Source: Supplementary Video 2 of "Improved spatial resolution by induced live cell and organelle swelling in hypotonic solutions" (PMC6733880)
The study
The authors replace the culture medium of live mammalian cell lines with deionized water or a water/medium mix (hypotonic solutions) and image the cells and their organelles, using fluorescent marker proteins, before and during exposure.

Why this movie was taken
It follows the endoplasmic reticulum (ER) in part of a live U-2 OS cell (human cell line). The cell co-expresses CD3delta-GFP (green), a transmembrane protein marking the ER membrane, and ssRFP-KDEL (red), a protein marking the ER lumen. Columns: green, red, merge. Rows: maximum intensity projection (MIP) of the confocal stack on black; top view of a 3D volume rendering on grey; side view of the rendering on grey. All panels show the same region. Clock at top right, 0 to 580 s; 30 frames, so about 20 s apart. Deionized water was applied at 20 s. Confocal, 63x oil objective, z-step 300 nm, no deconvolution. Scale bars 2 µm.

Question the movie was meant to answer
Does the ER change in shape, size or arrangement after water is applied, when, and how are the membrane and lumen markers distributed relative to each other over time?

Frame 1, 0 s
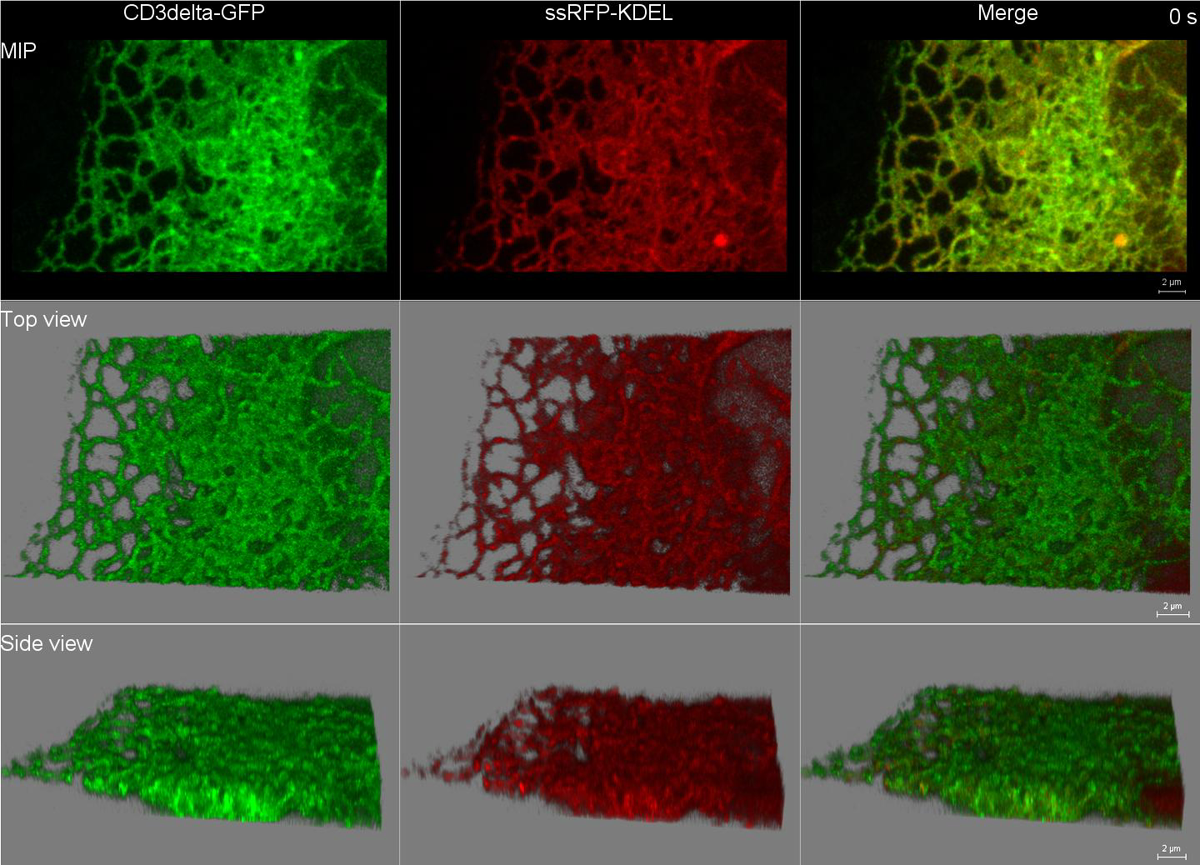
The ER of this U-2 OS cell is one continuous membrane compartment: sheets and dense tubule networks around the nucleus grade into a sparse net of tubules in the thin periphery. Curvature-stabilising proteins such as reticulons normally keep tubules narrow (roughly 50-100 nm, below confocal resolution), while fusion proteins such as atlastins join them at three-way junctions. CD3delta-GFP reports the bounding membrane and ssRFP-KDEL the lumen it encloses. Deionized water will dilute the medium, so water should enter the cytosol osmotically; the test is whether it also drives the ER to swell or break up, and whether that separates membrane from lumen.

Before water, the ER looks intact and unswollen. Thin tubules form closed polygons a few micrometres or less across at the tapering cell edge, and they merge inward into a mesh too dense to resolve in projection. Both markers trace the same tubules, as expected when the two walls and the lumen between them lie closer than the microscope can separate; local differences in their ratio probably reflect expression or noise. The weakly labelled, curved-edged region on the side away from the cell margin is probably the nucleus, crossed by overlying ER. One bright KDEL-rich spot may be a local accumulation of lumen protein.

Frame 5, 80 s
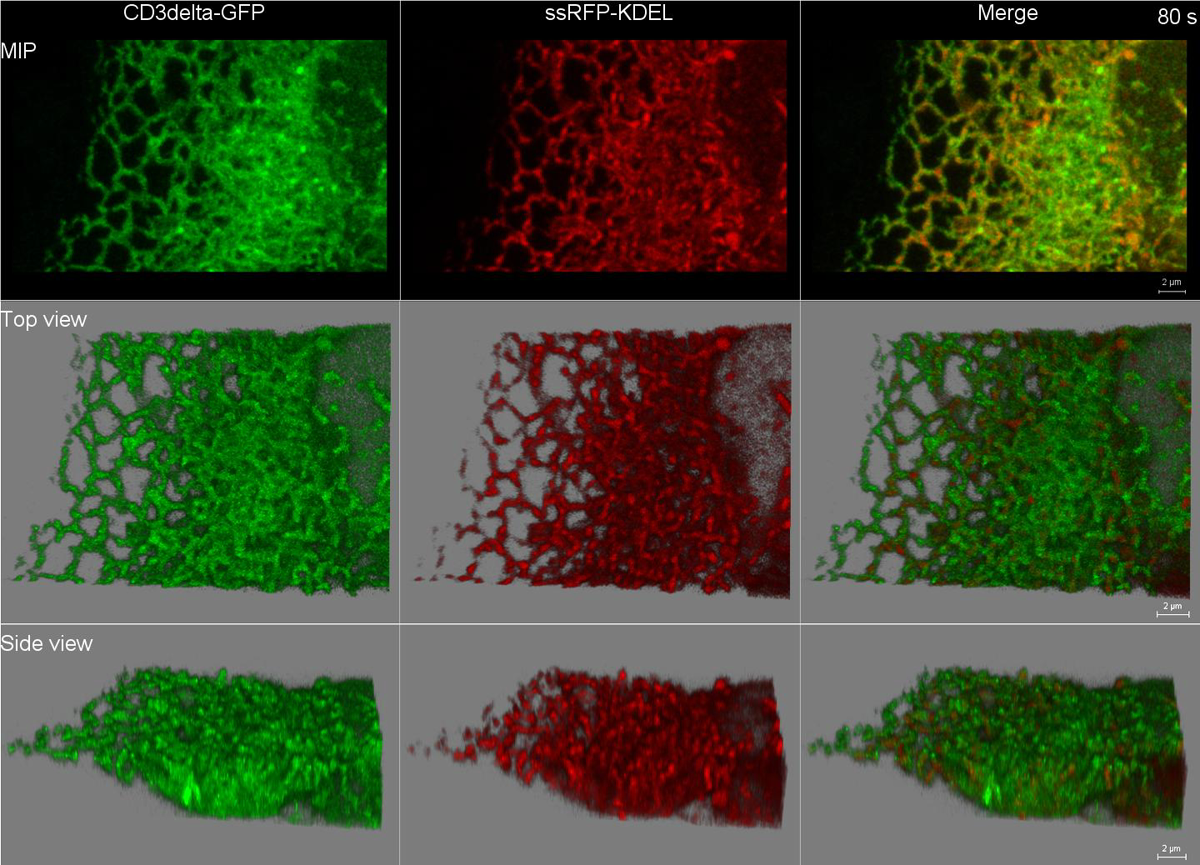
Within about a minute of water arriving, the ER begins to reorganise from inside: its lumen becomes uneven along the tubules while the network stays joined. From 40 s, and clearly by 80 s, ssRFP-KDEL gathers into short, thick, bright segments separated by dim gaps. CD3delta-GFP still runs through most of those gaps, so lumen-rich stretches now alternate with stretches showing mainly membrane.

Water has probably crossed the cytosol into the ER, dilating some tubule segments and leaving others narrow. Lumen volume rises with the square of tubule radius but membrane area only linearly, so modest dilation would separate the markers this way. Local constriction pushing luminal protein aside could do the same, and neither wall is resolved yet.

Dense patches near the periphery open into coarser mesh, and the long strands crossing the presumed nucleus give way to short pieces and spots. The ER-filled volume is slightly taller, consistent with early cell swelling, but there are no large vesicles yet.

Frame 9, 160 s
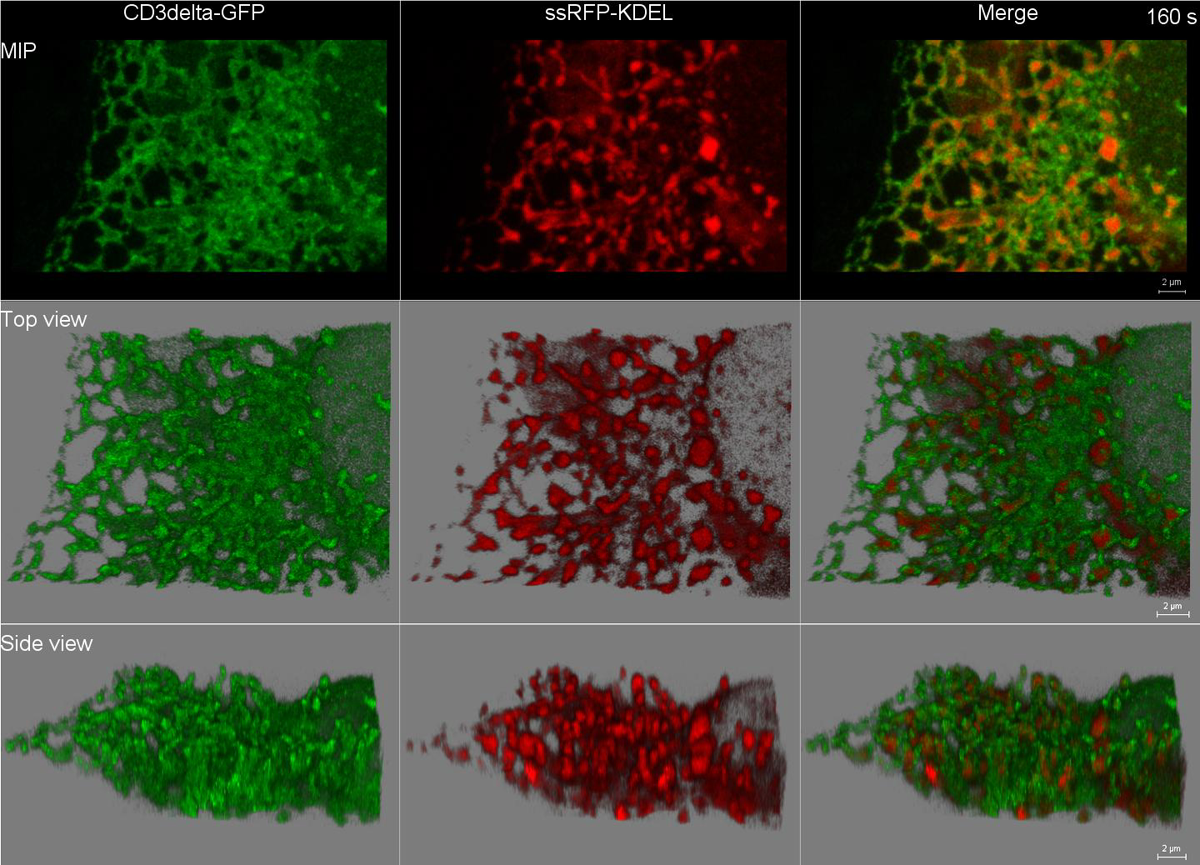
The ER lumen is now gathering into discrete swellings while the membrane still holds the network together. The short ssRFP-KDEL segments become beads by about 120 s, and from 140 s rounded bodies stand out, the most prominent, beside the presumed nucleus, about 1.3 by 1.8 µm. CD3delta-GFP still traces polygons and narrow links between swellings, many with little KDEL signal, so the markers are separating by local geometry and the ER has not visibly broken up.

Swellings this wide favour real dilation over luminal protein simply being squeezed along narrow tubules. Osmotic water entry probably inflates the least constrained stretches, while reticulon-type proteins may keep the others narrow. Neighbouring beads could then drain or fuse into wider ones, which need less pressure to stay open; fewer, larger bodies fit this, but single mergers cannot be followed at 20 s intervals. CD3delta-GFP forms no clear rim around them yet, and its overall dimming may be bleaching. A faint, diffuse patch in both markers near the periphery may be a thin sheet.

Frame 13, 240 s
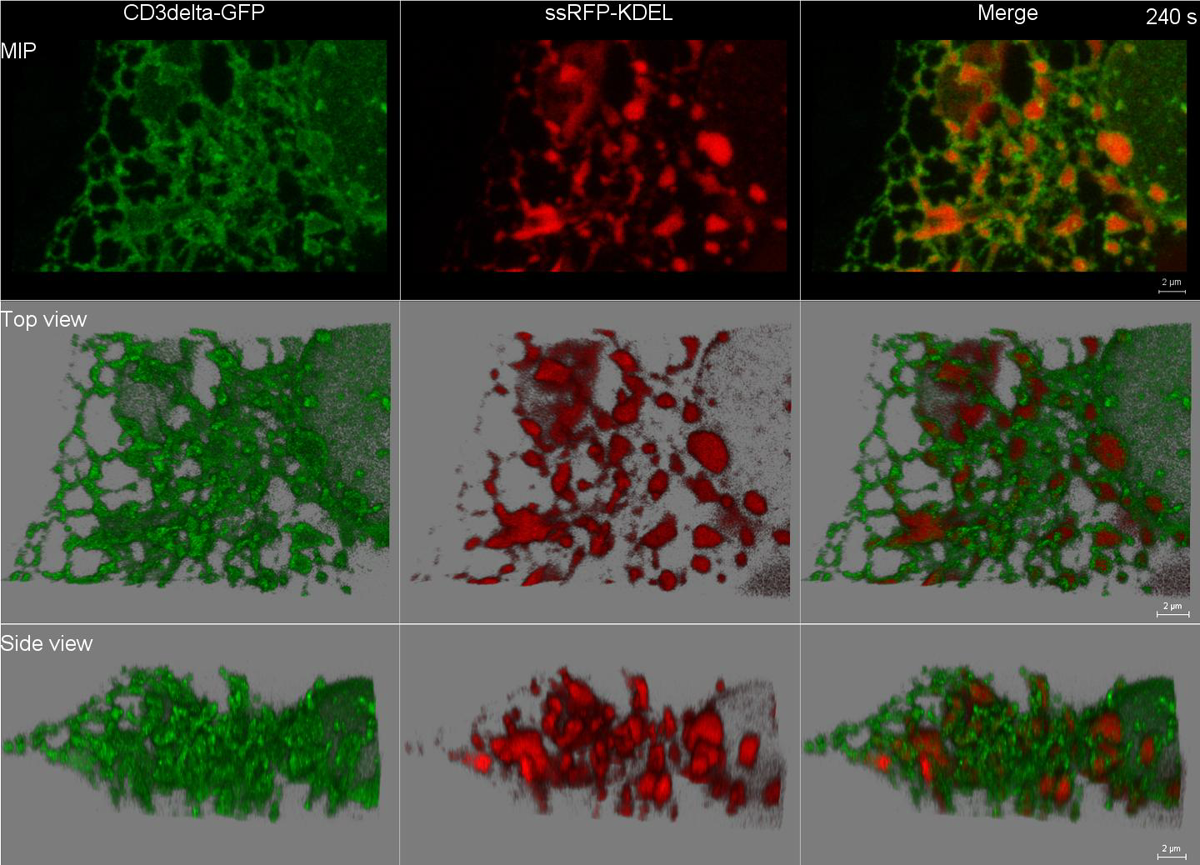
The ER lumen is consolidating into fewer, larger compartments while narrow membrane tubules persist between them. ssRFP-KDEL fades from many short segments and links as the body beside the presumed nucleus grows to about 1.8 by 2.9 µm, still elongated. Nearer the cell edge, KDEL pieces gather into a branched, lobed body about 3.5-5 µm long, now the biggest lumen-filled compartment in view. Near the nucleus-side body, a smaller lobed structure becomes a rod by 180 s and a compact, rounded body by 240 s, as expected if connected swellings merge and membrane tension pulls them toward a sphere.

CD3delta-GFP still traces polygons, especially at the cell edge, where many tubules now carry little detectable KDEL. The membrane network therefore outlasts the loss of visible lumen signal, probably because thin tubules drain into swellings. A faint CD3delta-GFP outline now appears around the nucleus-side body, supporting a dilated ER compartment over a luminal protein clump.

The diffuse peripheral patch gains KDEL beside an opening ER-free gap, so it may be a widening cisterna. ER height falls slightly, so this phase looks more like redistribution within the ER than further overall expansion.

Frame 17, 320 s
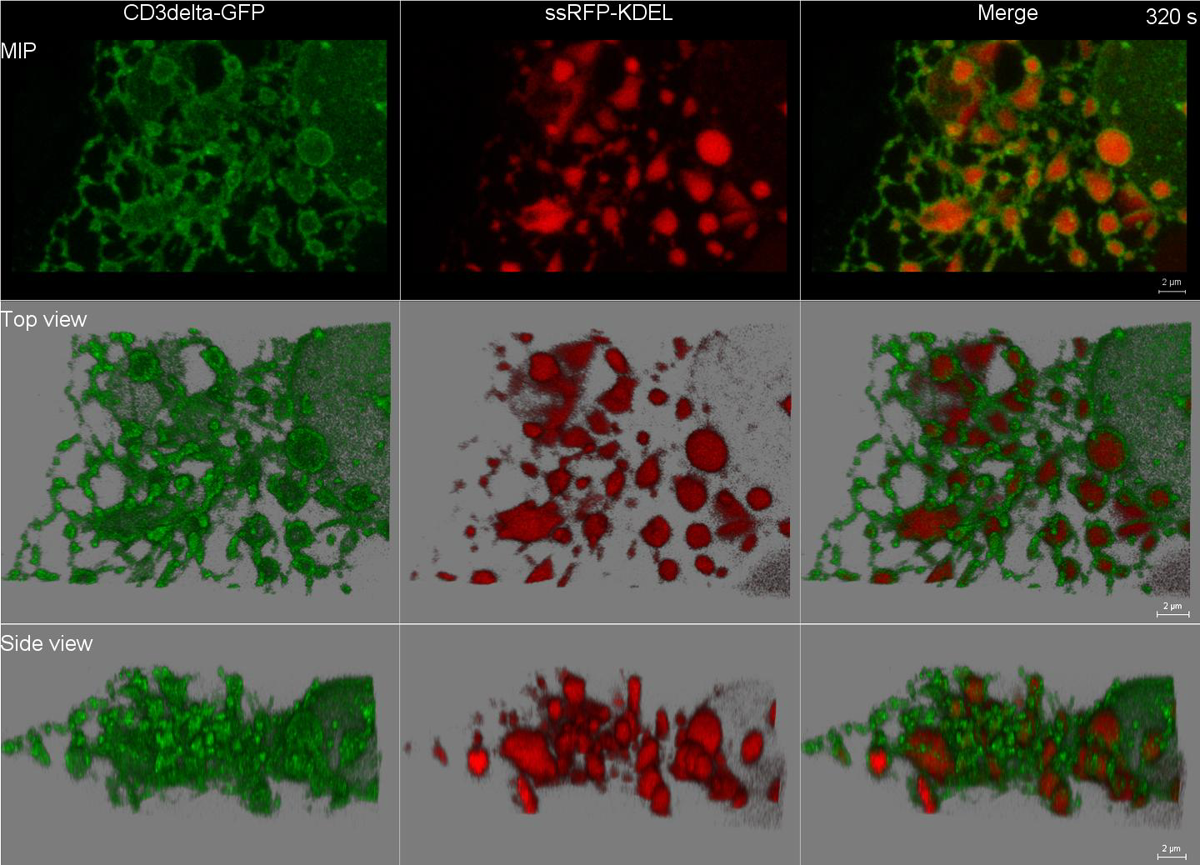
The dilated ER compartments are now rounding into vesicle-like bodies, and CD3delta-GFP finally resolves their membrane. The body beside the presumed nucleus goes from an oval with a pointed corner to nearly spherical by 300 s, shortening from about 2.9 to 2.6 µm while widening from 1.8 to 2.2 µm. A CD3delta-GFP rim encloses its KDEL-filled lumen, and smaller bodies nearby gain similar rims. This settles the earlier ambiguity: these are membrane-bounded ER swellings, wide enough for wall and lumen to be separated optically. Its projected area still grows by about a sixth, so it is probably filling a little more while membrane tension and internal pressure overcome the pull of attached tubules.

Between the bodies, most remaining KDEL links disappear while CD3delta-GFP tubules still reach many of them. At the cell edge, several polygons open and tubules end freely or appear as short pieces, mostly by 320 s. The network is probably starting to break, though some tubules may just have become too dim to detect. The bigger, lobed body nearer the edge remains irregular, probably still held by its tubules, and a KDEL-poor hole between its lobes, visible from 260 s, suggests that they have not joined completely.

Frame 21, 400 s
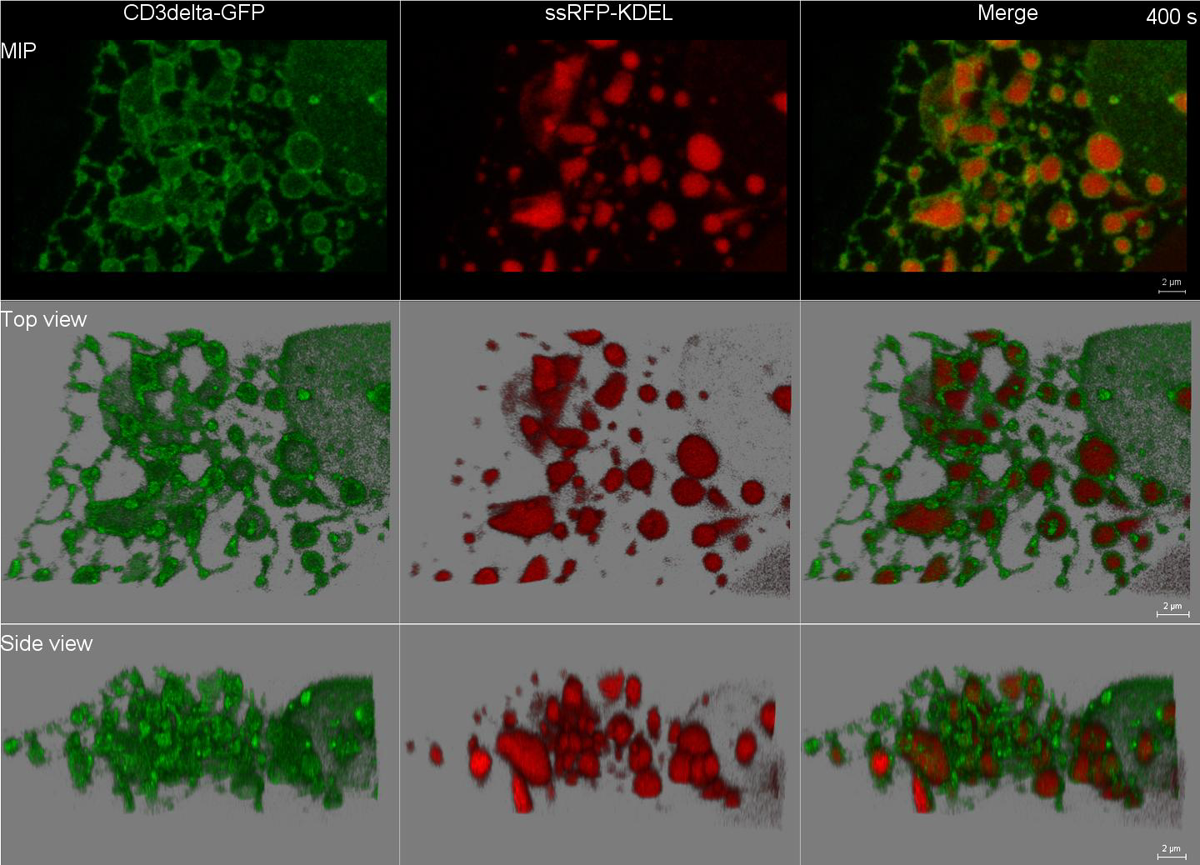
The ER is shifting from a tubular network towards separate-looking, membrane-bounded compartments, mostly by remodelling rather than further swelling. The largest round body, beside the presumed nucleus, stays about 2.4 µm wide, but CD3delta-GFP now draws rims around many smaller KDEL-filled bodies too. Between them the mesh thins and ER-free cytoplasm opens, most clearly beside the presumed nucleus, where several bodies keep few visible links. Membrane from these tubules is probably being absorbed into the swellings, though some links may have detached or dimmed.

The margin of the presumed nucleus advances toward the cell edge, and the round body beside it shifts about 0.8 µm the same way while the cell edge hardly moves. The nucleus is probably swelling too, although it could simply be displaced.

The lobed body nearer the edge smooths into a rod by 360 s, then a wedge, so attached tubules probably still pull on it. A neighbouring body now abuts the largest round one without merging; contact alone does not ensure fusion. In the diffuse patch, KDEL resolves into angular, membrane-edged compartments, probably cisternae pressed together or still tethered.

At the cell edge, thin CD3delta-GFP tubules still join small nodes over long stretches, so the breakup suggested at 320 s is at most partial there.

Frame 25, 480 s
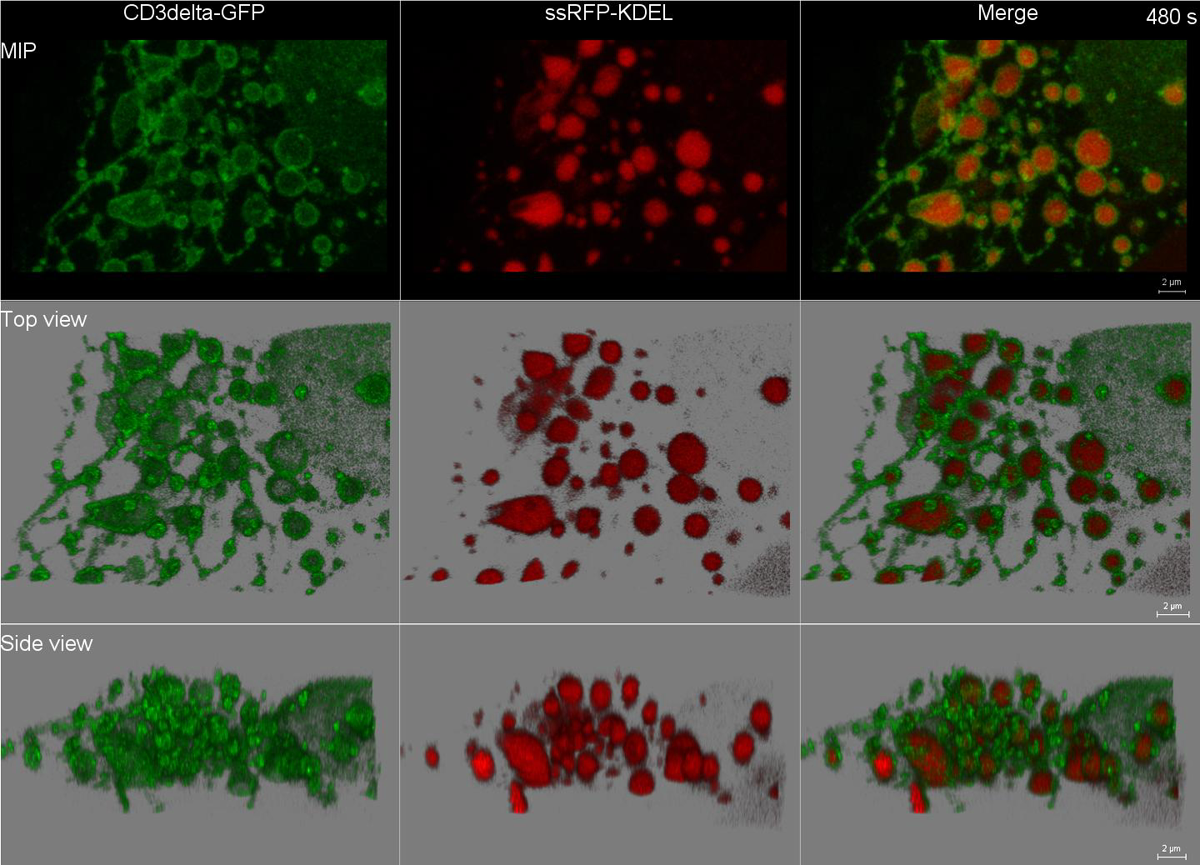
The ER swellings are rounding up and becoming more isolated, with little further enlargement. Some of the angular cisternae in the peripheral patch have become rounded KDEL-filled bodies with CD3delta-GFP rims, starting by 440 s, while others remain triangular or oval. Membrane tension and internal pressure probably round them as neighbours and tethers release their hold; a faint sheet-like remnant persists. The largest round body keeps its size and still abuts its neighbour unmerged, so these membranes can stay in contact for over a minute without visible fusion. Both shift further toward the cell edge as the margin of the presumed nucleus keeps advancing, so the space between nucleus and edge is narrowing. A nearby elongated KDEL streak disappears, probably having drained or rounded into a neighbour.

At the cell edge, several polygons collapse and CD3delta-GFP membrane gathers into a long, nearly straight strand running inward, evident from 440 s and straightest by 480 s. Tubules are probably zipping together under tension; elsewhere they thin into strings of beads. This peripheral membrane is therefore reorganising, not simply fragmenting.

The wedge becomes a teardrop whose CD3delta-GFP-outlined tip keeps the KDEL-poor notch seen between the earlier lobes, probably an incomplete merger, although another organelle could indent it.

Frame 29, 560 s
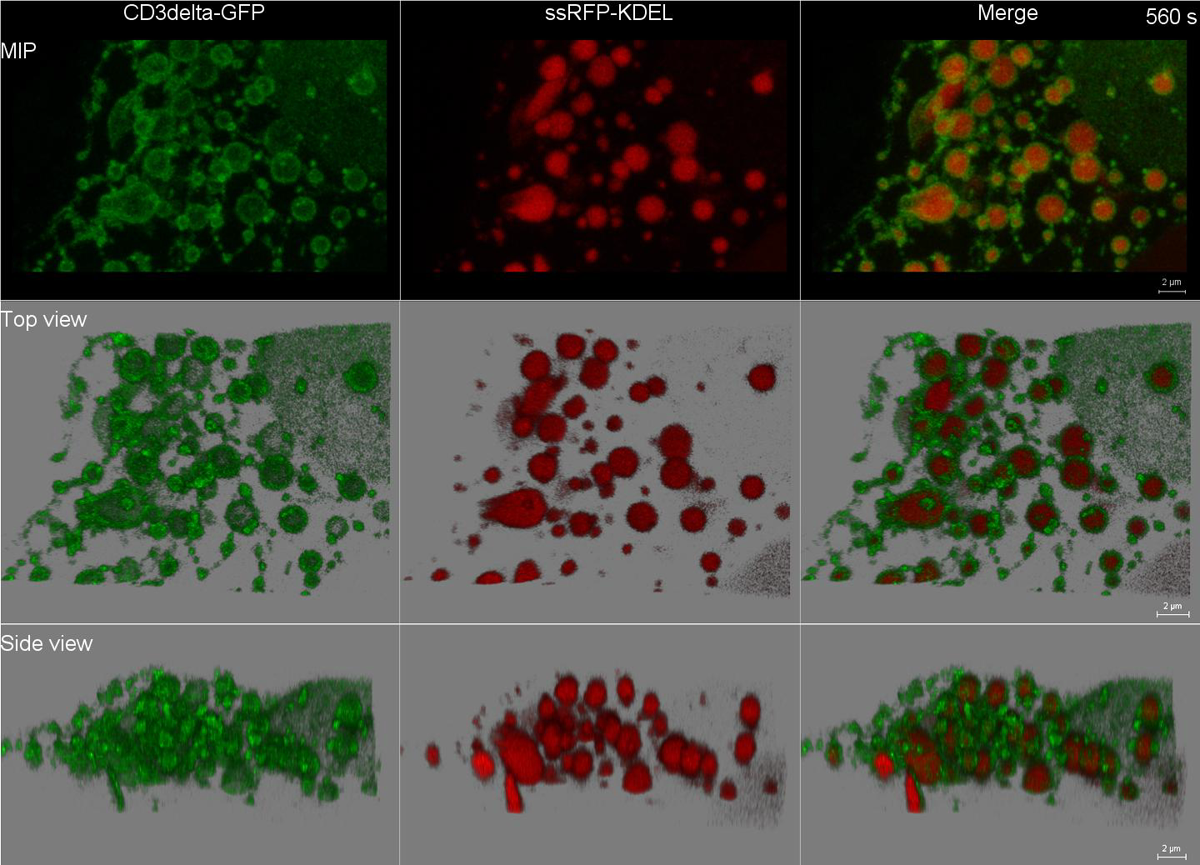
The remaining ER tubules are now losing continuity, while most large swellings keep their identity. The straight peripheral strand was transient: it turns granular at 500 s and breaks into beads by 520-540 s. By 560 s its outer part remains only as fine, faint threads, and membrane collects beside the teardrop. This resembles pearling, in which tension makes a membrane tube unstable and gathers its membrane into beads. Scission is likely in places, but links too thin or dim to detect could remain.

In the peripheral patch, KDEL gathers into a short, rod-like body beside the rounded ones as the sheet-like remnant shrinks, so conversion of cisternae into compact compartments continues. The teardrop keeps a blunt tail, probably still tethered.

The largest round body narrows slightly, from about 2.4 to 2.3 µm, and loses about a quarter of its KDEL signal from 480 s, while its abutting neighbour stays nearly constant. Its CD3delta-GFP rim fades as well, so a leak or dilution of luminal protein alone would not explain the change; poorer light collection from this body as the nuclear margin advances is another possibility. The pair shows no clear fusion, and overall ER height is steady, arguing against continued bulk swelling.

